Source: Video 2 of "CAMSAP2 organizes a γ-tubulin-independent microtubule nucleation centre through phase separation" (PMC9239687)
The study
The authors purify recombinant mouse CAMSAP2, mix it with or without pig brain tubulin in vitro, and use light and electron microscopy to study its assemblies and its effect on microtubule formation.

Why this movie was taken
It is part of testing the physical nature of bodies, called condensates, formed by purified full-length GFP-tagged CAMSAP2. There are no cells. A protein solution in a flow chamber is imaged by confocal microscopy; one condensate fills the single panel. Green is GFP-CAMSAP2. A region of the target condensate is bleached with the laser (fluorescence recovery after photobleaching); its position and size are not stated. The printed clock is minutes:seconds, from -00:10 to 18:40, with 00:00 immediately after bleaching. The caption says recording began immediately after bleaching, but the first frame is labelled -00:10. The methods give one image every 10 s. The exact protein concentration is unclear and no scale bar is visible in the frames supplied.

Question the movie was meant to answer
How does GFP fluorescence in the condensate behave over time after photobleaching?

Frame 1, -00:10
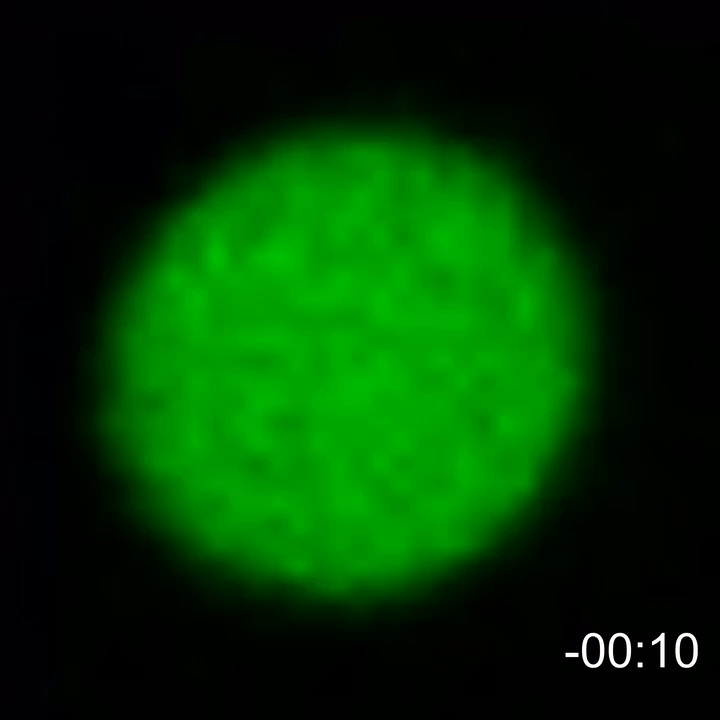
The GFP-CAMSAP2 here has gathered into a condensate, a dense protein-rich body that persists in buffer without cells, membrane or any visible microtubule. In cells, CAMSAPs recognise free microtubule minus ends through their C-terminal CKK domain, and CAMSAP2 decorates and stabilises the microtubule grown from that end (PMC10940162), so it supports arrays not anchored at centrosomes. Its coiled coils and long, probably disordered linkers offer many weak contacts, a plausible basis for this self-assembly.

At -00:10, before the bleach, the GFP signal fills the whole body and drops to background outside, so the protein is strongly concentrated inside relative to the surrounding solution. The nearly round outline fits a body shaped by surface tension, but roundness alone cannot show that it is still fluid, since a droplet can round up and then gel. The fine mottling has no clear core or shell and may be mostly detector noise and compression.

The bleach will destroy GFP fluorescence in one region without, ideally, removing the protein. Most recovery should then come from unbleached CAMSAP2 moving in from the rest of the condensate or from solution, although GFP can also be driven into a reversible dark state that returns without movement (PMC4169462). Fast, full refilling would indicate mobile molecules; slow or partial refilling would indicate long-lived contacts, as in a gel. This frame gives the reference level for that comparison.

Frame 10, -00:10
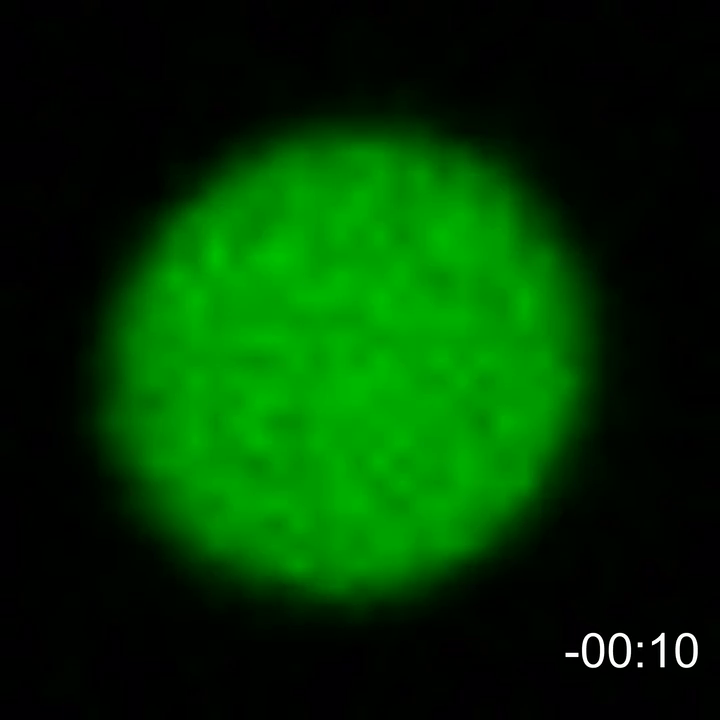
The CAMSAP2 condensate has not visibly changed, and no experimental time has passed: the clock still reads -00:10, and the GFP pattern is the same down to its fine mottling, so this is almost certainly the same pre-bleach exposure held on screen. The unchanging pattern therefore cannot be taken as evidence that CAMSAP2 molecules are locked in place, nor can the steady brightness show that the condensate is stable or resists fading under imaging. Even in a later exposure, a constant GFP level could hide rapid exchange, because labelled molecules swapping places leave the total unchanged. That is why the bleach is needed: it makes one population dark so that movement can be seen. The body is still unbleached, with GFP-CAMSAP2 filling it throughout.

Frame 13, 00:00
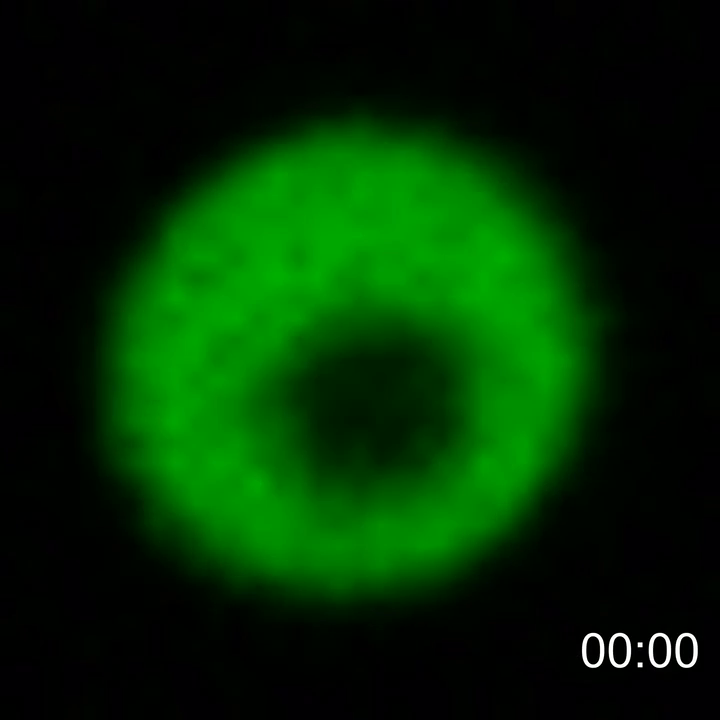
The CAMSAP2 in one patch of the condensate has lost most of its GFP signal to the bleach, falling to about a sixth of its earlier level, while the protein itself is presumably still there: the outline of the body is essentially unchanged, with no dent or collapse. The patch is off-centre, a little over a third of the body's diameter, and enclosed on all sides by bright CAMSAP2, so in this plane unbleached neighbours border it all round. Molecules above or below the plane, or in solution, could also refill it. The plane as a whole has lost about a fifth of its signal, and even CAMSAP2 far from the patch is about 6% dimmer, perhaps from stray bleaching light.

That the patch is still so dark means that CAMSAP2 did not mix across the body during the bleach and the short delay before imaging, which argues against very fast, water-like diffusion. The patch has a somewhat broader margin than the condensate's own edge, so optical blur alone does not explain it; spread of the bleaching laser or slight molecular mixing could. The mottling elsewhere has rearranged, which fits noise better than fixed structure. Recovery starts from here.

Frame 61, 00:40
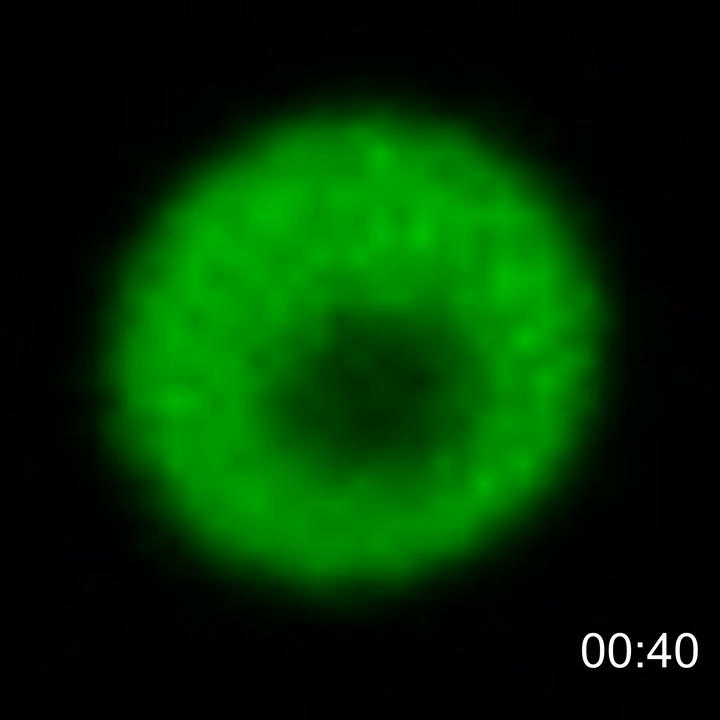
The bleached patch has begun to regain GFP signal, steadily from one exposure to the next: its centre rises from about 17% of the pre-bleach level to about 29% by 00:40, and its margin softens a little. The centre is still the darkest part. Inward movement of bright CAMSAP2 with outward movement of dark molecules would do this, so at least some CAMSAP2 contacts probably break and re-form within tens of seconds.

Exchange within this plane cannot be the whole story, however. Swapping bright and dark molecules between neighbours conserves the total, yet the signal of the whole optical section rises by several per cent while the surrounding CAMSAP2 loses nothing. Bright CAMSAP2 has therefore probably also entered from above or below the plane or from solution, or some GFP has returned from a reversible dark state. GFP is known to do this on a scale of seconds (PMC4169462), which would add signal without any protein moving. The body changes width by only about 2%, so a focus shift explains little. Such early refilling shows that part of the signal is quick to return; how far it continues will help separate a viscous liquid from a partly gelled body.

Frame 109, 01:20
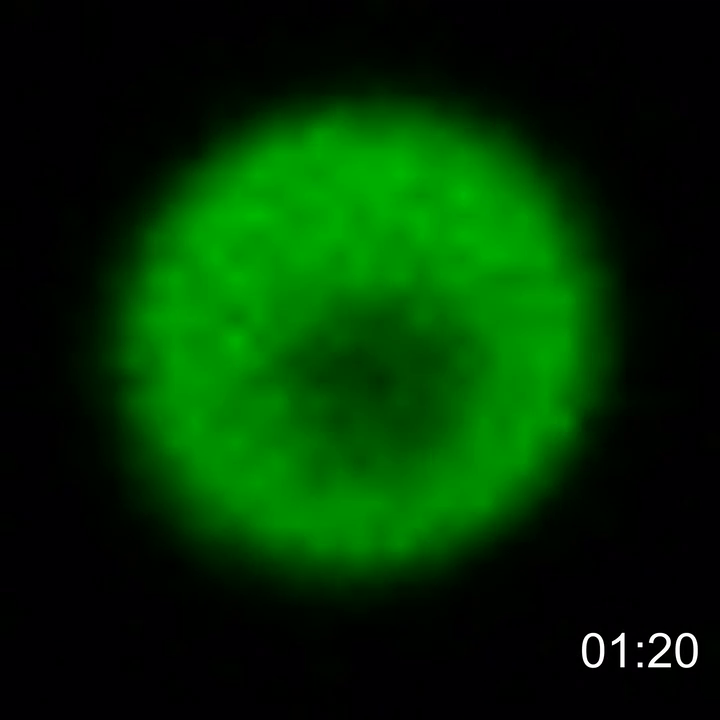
CAMSAP2 is still exchanging between the bleached patch and its surroundings, and the patch fills at an even pace. By 01:20 its centre has reached nearly 40% of its pre-bleach level, from under 30% at 00:40, yet it is still clearly the darkest part of the body. The margin has gone on softening, by about a fifth since the bleach. That is what diffusion should produce: bright molecules work inward while bleached ones, which cannot be seen, work outward. The patch keeps its place within the condensate, so there is no sign of bulk flow carrying it along.

Unlike the first 40 s, the section as a whole now gains no signal while the centre brightens. Redistribution within the plane would keep the total constant in just this way, which strengthens the case for moving protein over GFP dye recovery. A slightly softer body edge means that focus could contribute a little. Probably each CAMSAP2 makes several weak contacts, so it must release many before travelling far. Some mobility is now well supported, but the still-dark centre does not tell us whether a fraction is immobile.

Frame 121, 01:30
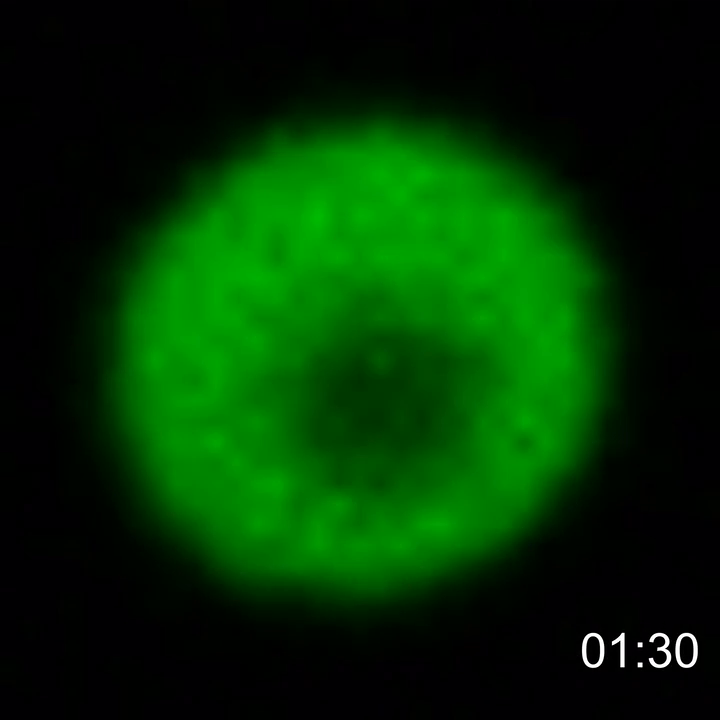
The CAMSAP2 condensate moves abruptly as a unit in these 10 s, by about 4% of its diameter, and the bleached patch moves with it and keeps its place inside. A jump that carries everything together is a shift of the stage or of the whole body, not internal flow.

The patch centre is darker than at 01:20, and the body is nearly 2% wider. Diffusion cannot unmix bright and bleached molecules, so this is not a real reversal. More probably the jump also changed the depth of the optical section, which now cuts the bleached volume differently.

The step takes back only about a fifth of the contrast recovered since the bleach. The patch centre is still about twice as bright as at 00:00, so most of the early refilling survives the change of section. CAMSAP2 mobility therefore remains supported, while the persistent dark core fits many lasting contacts between molecules, without yet showing that a fraction is immobile.

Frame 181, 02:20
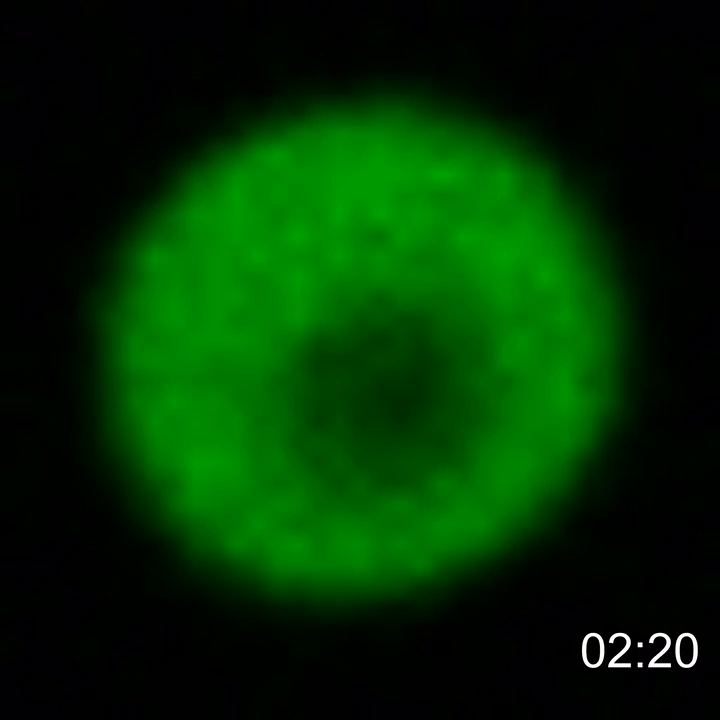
The CAMSAP2 condensate gains signal in its bleached patch at every step to 02:10, then appears to lose it in a single exposure at 02:20. The earlier part fits slow refilling: the centre brightens by about a fifth while the surrounding protein dims by only a few per cent. A gradual focus drift could add to that gain, because the body's edge softens slightly at the same time.

At 02:20 the body becomes about 4% wider and crisper-edged, its unbleached part dims by about 8%, and the patch drops below its 01:30 level. Condensates do not grow, dim and unmix together within 10 s, so the optical section has almost certainly shifted to a different depth. Because the patch is distinctly dark there too, the bleached zone extends through some depth, which would limit refilling from above and below.

Net progress over these 50 s cannot be separated from the change of section. Most molecules near the centre have probably not been replaced, as expected if each CAMSAP2 is held by several contacts that rarely all release together. Slow exchange and a trapped fraction both remain possible.

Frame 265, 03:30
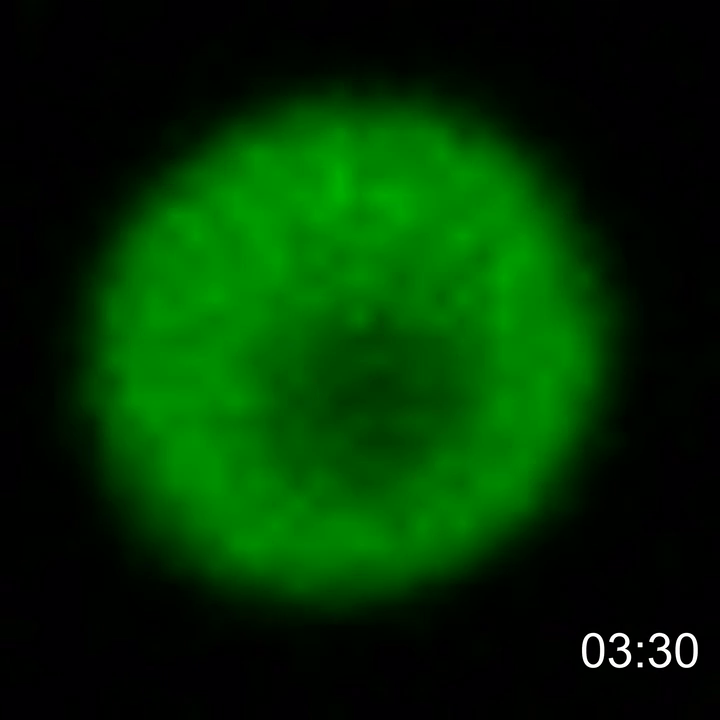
The CAMSAP2 condensate is exchanging molecules slowly, and the patch centre brightens by about a fifth between 02:20 and 03:30. The gain builds to 03:00, is interrupted at 03:10 when the whole body jumps and the patch looks darker, then resumes. The dip is probably another small change of optical section. Because the body is as wide at 03:30 as at 02:20 and its unbleached part about as bright, this gain is less easily blamed on focus than the one before it. The dim zone stays broad, with a shallow edge, as two-way diffusion predicts: bright CAMSAP2 works inward and bleached CAMSAP2 outward.

The body's jump carries the patch with it, so the bleached molecules remain part of the same body, with no sign of stirring inside. After three and a half minutes the patch is still plainly visible, which argues against a freely mixing, low-viscosity liquid. Probably many CAMSAP2 contacts hold each molecule and open only occasionally, but a very viscous liquid and a partly gelled network would still look alike here.

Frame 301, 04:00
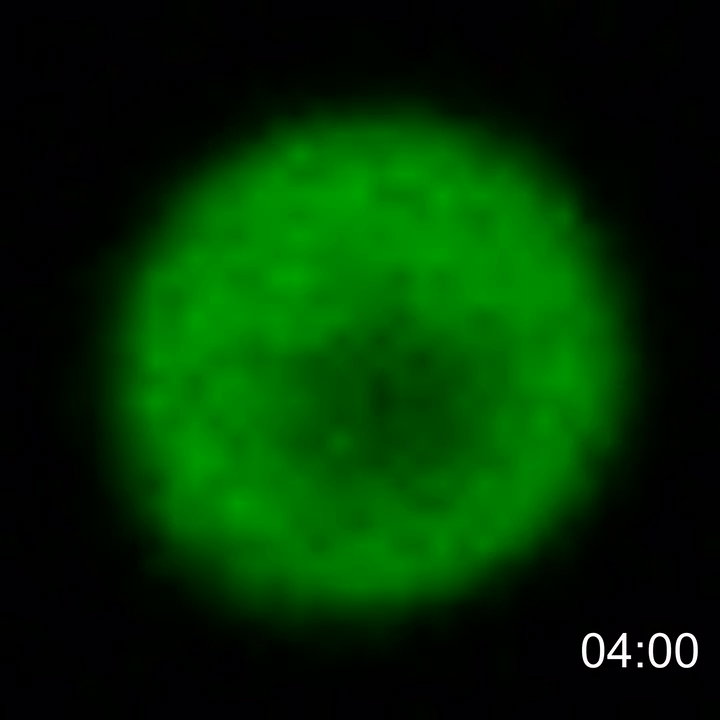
The CAMSAP2 condensate keeps the partial lightening of its bleached patch and adds a very small gain over these 30 s. The centre is unchanged at 03:40, lighter at 03:50 and only slightly less so at 04:00, while the dim zone stays broad with a shallow, uneven edge. Because the lighter centre holds across four exposures with the body almost constant in width, slow two-way exchange of bright and bleached CAMSAP2 is better supported than by the 03:30 exposure alone, although the flicker is still nearly as large as the gain.

Between 03:50 and 04:00 the whole body jumps by about 6% of its diameter and carries the patch with it, keeping its rounded outline. That is probably a shift of the stage or of the condensate, with no sign of flow inside it. After four minutes roughly two thirds of the original contrast remains, so CAMSAP2 probably moves by occasional release from several contacts. A permanently held fraction is still neither shown nor excluded.

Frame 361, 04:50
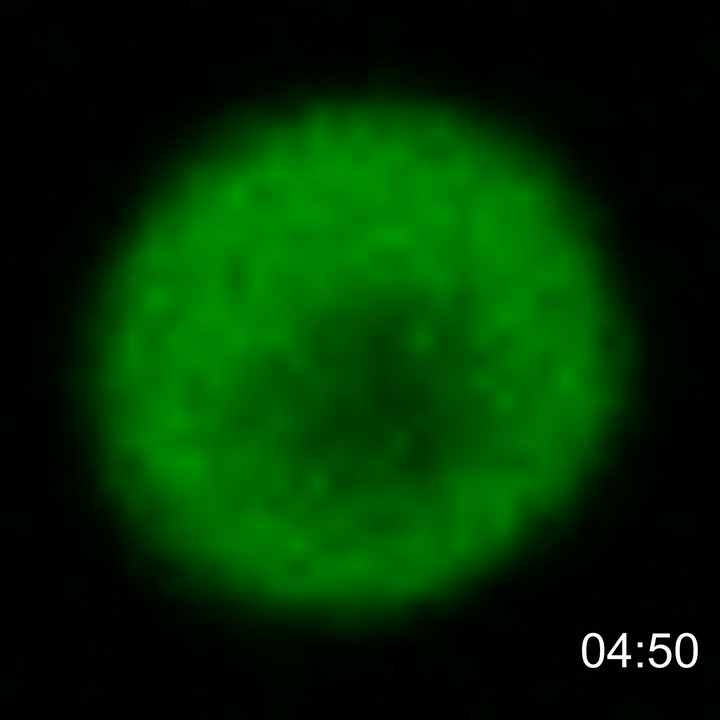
The CAMSAP2 condensate refills its patch slightly from 04:00 to 04:40, by about a tenth at the centre, before a change in the imaged section hides the gain at 04:50. Up to 04:40 the patch keeps its place and a shallow, uneven edge, and the surrounding protein stays about as bright, so a little bright CAMSAP2 has probably moved in.

At 04:50 the dim zone is abruptly wider, its centre is darker than at 04:00, the unbleached protein is about 7% dimmer, and the whole body is more than 4% wider and has jumped sideways. Outward spread of bleached CAMSAP2 could widen the zone, but it should lighten the centre too, and it would not enlarge the body within 10 s. The optical section has almost certainly shifted, as at 02:20, to a depth where both the body and the bleached volume are wider.

Abrupt changes in patch width or depth are therefore a poor measure of diffusion here, and gradual changes between them are more telling. Those still favour slow exchange, with CAMSAP2 held by many lasting contacts.

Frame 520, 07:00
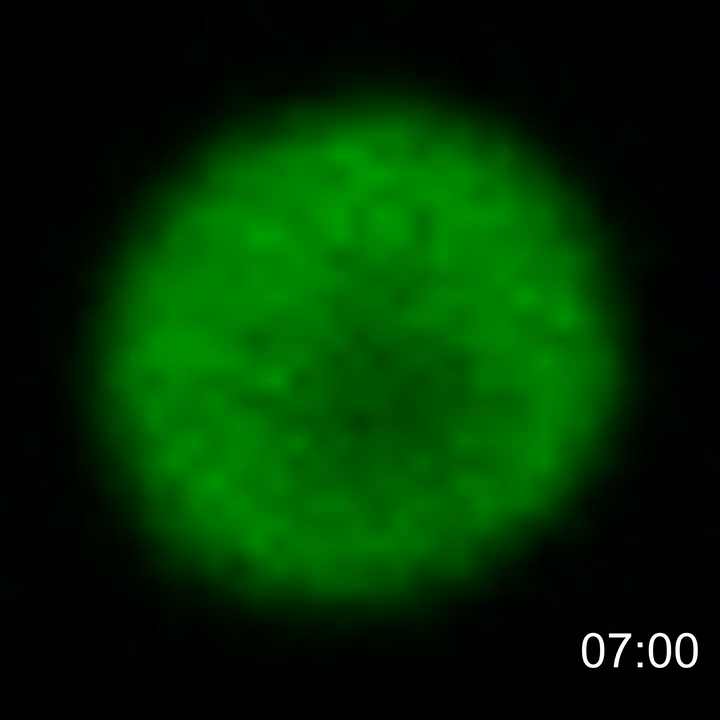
The CAMSAP2 condensate is slowly refilling its bleached patch. The centre changes little at 05:10 and 05:30, drops at 05:40 as the body widens slightly in another small section shift, and then brightens through 06:40 to 07:00, when it merges with its surroundings through a shallow gradient. Over the whole interval the centre gains about 30% while the unbleached protein stays about as bright, so the contrast falls mainly because the patch gains GFP signal.

Some of that gain may be optical. From 05:40 to 07:00 the body gradually narrows by 3 to 4% and its edge softens, as slow defocus would do, and blurred light from bright CAMSAP2 would then partly fill the patch. Still, the patch is no darker against its surroundings at 05:40 than at 03:30, although the wider section at 05:40 shows it more starkly, so exchange of CAMSAP2 molecules is the likelier main cause.

The dim zone that looked unusually wide at 04:50 is narrower by 05:10 while the body keeps its new width and dimness. Its width at 04:50 was therefore partly noise, but the section shift stands.

Movement over minutes suits molecules held by several weak contacts that release only occasionally. Some deficit remains after seven minutes, which could be slow mobile protein or a trapped fraction.

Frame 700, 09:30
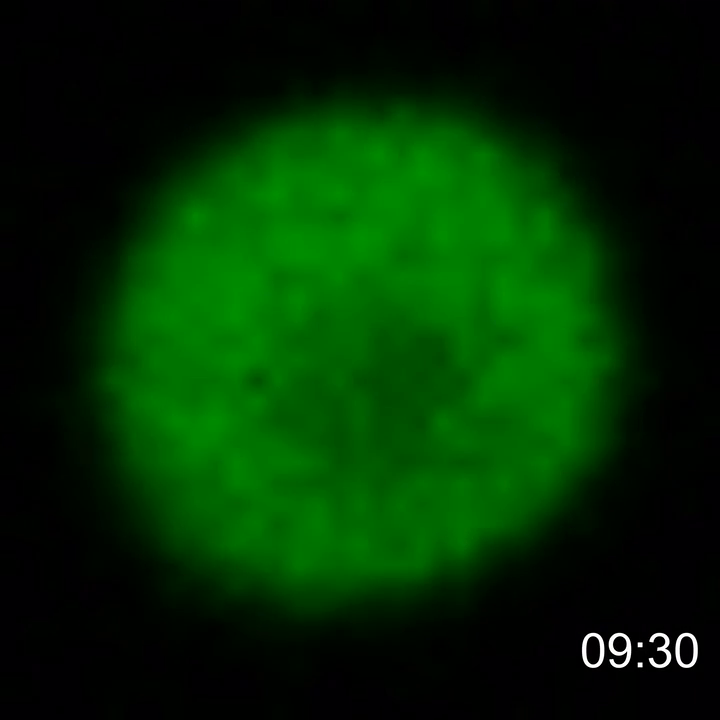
The CAMSAP2 condensate is still exchanging molecules slowly across the bleached patch, with little net gain at the centre beyond the level first seen at 07:00. That level was partly a favourable exposure: at 07:20 the centre is distinctly darker again. From 08:10 to 09:30, however, the patch stays a shallow, broad depression with an irregular edge, so the partial refilling now holds across several exposures and is no longer a single reading.

The condensate keeps its size and rounded outline, and the patch keeps its place within it, which favours molecules wandering between neighbours over bulk flow. As the gradient flattens, diffusion should slow the visible refilling, so this modest pace does not by itself mean recovery has stopped. The unbleached protein may be slightly dimmer by 09:30, from mixing with bleached molecules or from repeated imaging, and either would lower the contrast without adding bright CAMSAP2 to the centre. A held fraction remains possible.

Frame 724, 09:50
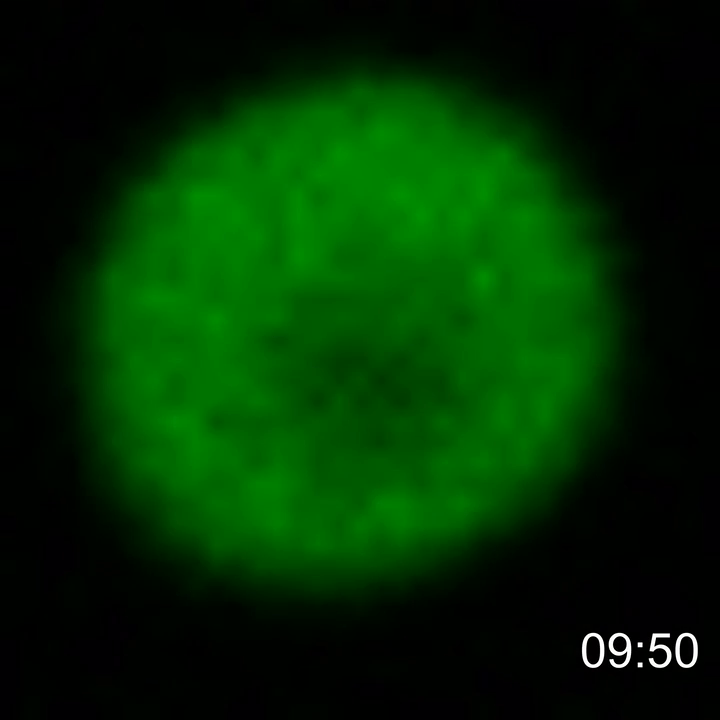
The CAMSAP2 condensate shows no net refilling of its bleached patch over these 20 s, which is expected if molecules take minutes to work their way past their neighbours. The patch looks much the same at 09:40. At 09:50 its centre is somewhat darker, but mixing cannot re-concentrate bleached CAMSAP2, so this is more likely noise or a slightly different optical section than lost recovery. The drop is within the flicker seen before, so the partial recovery reported at 09:30 still stands, though its level is uncertain.

Between 09:40 and 09:50 the whole body shifts a little, keeping its rounded outline and carrying the patch along. That again fits drift of the stage or condensate, with no sign of internal flow. Nearly ten minutes after the bleach, a central deficit remains, so many CAMSAP2 contacts are probably long-lived. Slow exchange and a permanently held fraction still cannot be told apart.

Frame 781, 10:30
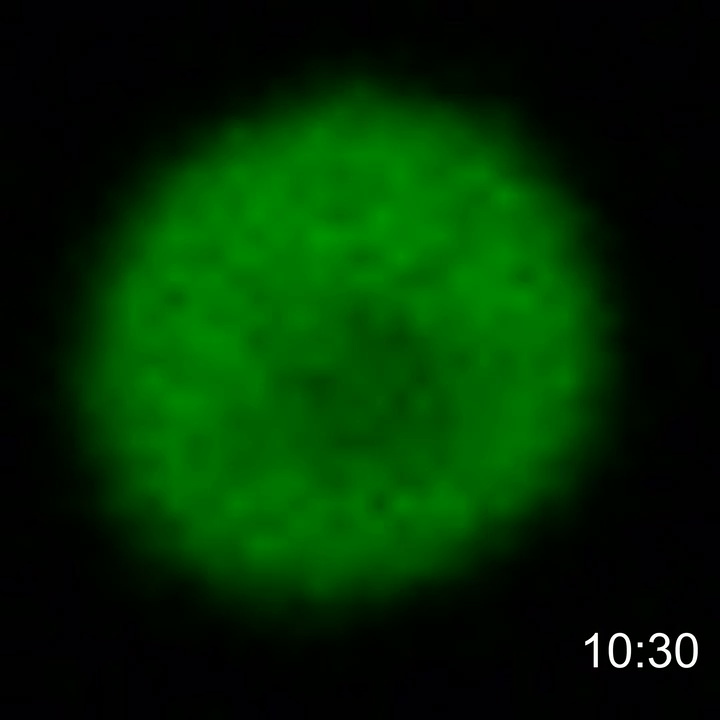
The CAMSAP2 condensate shows no sustained refilling over this interval, so its molecules are still exchanging too slowly to outpace the flicker. The bleached patch looks broad with a fairly crisp upper edge at 10:00, shallower at 10:10, and darker again by 10:20. Two different exposures carry the 10:30 label: the patch is distinctly dark in the first, then smaller and somewhat lighter in the second. Timing is therefore uncertain by about one exposure, and so abrupt a change probably reflects noise or a slightly different optical section more than a burst of CAMSAP2 exchange.

The whole body also shifts between those two exposures, keeping its rounded outline and carrying the patch with it, which again fits drift and not internal flow. The lighter last exposure would support continued slow mixing only if it persists. CAMSAP2 molecules probably remain held by several contacts that rarely release together, and the remaining deficit still does not show whether some are permanently trapped.

